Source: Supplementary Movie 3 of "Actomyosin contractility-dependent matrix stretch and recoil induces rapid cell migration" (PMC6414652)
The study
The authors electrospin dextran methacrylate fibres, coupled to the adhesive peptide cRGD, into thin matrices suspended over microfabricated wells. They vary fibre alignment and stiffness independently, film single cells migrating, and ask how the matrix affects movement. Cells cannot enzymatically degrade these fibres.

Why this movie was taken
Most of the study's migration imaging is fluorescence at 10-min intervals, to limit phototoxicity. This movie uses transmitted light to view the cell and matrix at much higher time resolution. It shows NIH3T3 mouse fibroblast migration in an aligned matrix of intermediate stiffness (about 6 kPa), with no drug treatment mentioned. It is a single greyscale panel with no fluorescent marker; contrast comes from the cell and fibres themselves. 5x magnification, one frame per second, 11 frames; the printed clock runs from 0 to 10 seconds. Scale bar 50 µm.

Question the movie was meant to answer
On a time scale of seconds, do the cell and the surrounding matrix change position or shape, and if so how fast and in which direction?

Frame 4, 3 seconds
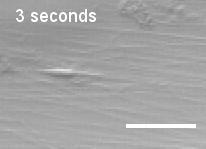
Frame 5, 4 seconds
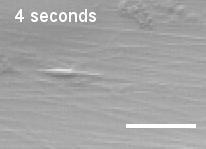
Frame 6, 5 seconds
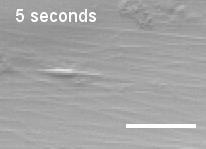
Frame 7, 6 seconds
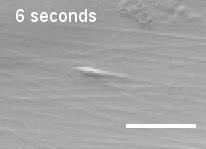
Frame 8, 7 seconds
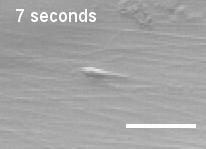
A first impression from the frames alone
The cell jumps along the fibre axis within one second as nearby matrix recoils, with no protrusion seen beforehand. Seen: after five still seconds, the rear moves about 25 µm and the front about 18 µm toward the thin process. Fibres on one flank ahead shift about 10-12 µm the same way, while the debris cluster and the fibres farther to the sides stay put. Known: actin-driven crawling is roughly a thousandfold slower. Inference: the rear adhesions failed, and elastic energy stored in the stretched cell and in fibres drawn back toward it moved the cell like a slingshot. The front's advance is the key point, because ordinary tail retraction moves only the rear. Migration imaging at 10-min intervals would show this only as a large displacement between two frames.

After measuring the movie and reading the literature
Cell snaps forward when stretched fibres recoil
One mouse fibroblast that had sat still for five seconds jumped about 20 µm between two frames one second apart while fibres around it sprang, which is the "slingshot migration" that the source paper itself discovered, named and measured.

The first reader saw correctly, in one cell and one event. For five seconds this fibroblast is still, to within the 0.3 µm by which fixed debris appears to wander. Between the 5 s and 6 s frames its body moves about 20 µm along the fibres. The rear advances 21-26 µm and the front 18-21 µm, depending on how the edge is drawn. The debris moves no more than a tenth of a pixel, so the stage did not jump.

The matrix moves too. On one flank ahead, 24 of 24 blocks that could be matched go forward by 7-14 µm. Behind the cell at upper left, 8 of 12 go the other way by 1-3 µm, which the reader missed. On the other side ahead, 13 of 18 stay put, and 5 slip back slightly without an explanation. A knock or current would hardly do this, and a tail snapping into the cell would not carry the front and the fibres beyond.

Several things did not support the reading or could not be tested. Stretched fibres should shorten, giving a shift that fades with distance; only 2 of 7 rows show it, so I withdraw a strain estimate. Fibres at lower left could not be followed. My count of jumps in Movie 8 does not separate DMSO from blebbistatin. This cell is slower than the published mean. Rear rupture and stored energy are inferred, since nothing is labelled.

Those causes rest on the paper: beads recoil both ways from the old trailing edge, torn actin and paxillin remnants stay on the matrix, and inhibitors abolish the mode. Single-step jumps of 89 and 50 µm appear in the slingshot clips of Movies 2 and 4, and one by eye in Movie 5; neither of two cells in stiff clips jumps.

None of this is new. It is the paper's central discovery, slingshot migration, and this movie is cited for a recoil speed of 45.2 ± 15.1 µm/s, plotted beside ten-minute sampling. Authors and reviewer debated tail recoil, and Supplementary Fig. 4 shows a fibre that was not engaged keeping its length.

What remains is a slow tail. In the next four seconds the rear gains 5.4 µm, the front 3.0 µm and fibres ahead 1.1 µm. Its cause is untested. It resembles the viscoelastic retraction of cut stress fibres, and it is one cell only.

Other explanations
(1) Stage shift, dropped frames or splice, 3%: debris moves at most 0.1 px at the jump and 13 of 18 blocks on the other side stay within 1 px. A cut in time cannot be wholly excluded from pixels; the clock and the stated one frame per second oppose it.
(2) Knock or flow, 2%: fibres ahead and behind move in opposite directions and neighbours are still. Five blocks on the other side ahead move backward 2-4 px; I cannot explain these, but one uniform push would not either.
(3) Tail retraction from tension inside the cell alone, as a reviewer argued from Chen's work, 5% as sole cause: the front advances 18-21 µm and fibres ahead move too, while the cell shortens only about 1-8 µm depending on edge definition. Release of cell tension may share in the drive; the split is not measured.
(4) Fast crawling, below 1%: no protrusion is resolved beforehand; continuous crawling is about 0.015 µm/s.

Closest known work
PMC6414652 (source, opened): the same event in the same movie; nothing in the first reader's finding is left as new.
PMC4559901 (opened): laser-cut stress fibres retract viscoelastically, followed every 2 s for 80 s. Same: slow retraction after tension is released. Differs: inside adherent cells, cut by laser, no matrix recoil. It bears only on the creep after the jump.
Chen's chick fibroblasts on glass: known only through the source text and review file; a guessed id was not available. Same: tail rupture and elastic recoil. Differs: rigid substrate.
PMC4263163 (search opening only): bacterial "slingshot" by pili; shared word, other mechanism.
Left as new: at most the creep, in one cell.

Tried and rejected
Withdrawn: my "about 15% fibre shortening", which came from one row; finer rows show a fall in only 2 of 7.
Not shown: loss of jumps under blebbistatin by my own count (4 of 132 against 2 of 191 links); I rely on Fig. 5 for that. The tracker is crude and includes a scene-change frame.
Rejected: pre-jump protrusion or rear slip (drift no larger than debris); stage motion.
Discrepancy: this cell's roughly 20 µm/s is about 1.6 s.d. below the published mean of 45.2; a one-frame speed is a lower bound, and one cell settles nothing.
Set aside: a -71.9 µm step in Movie 2 at a clip transition, and isolated block matches of the wrong sign, possibly false matches between parallel fibres (-9 px below the cell). A check failed on array bounds and was rerun as a check.

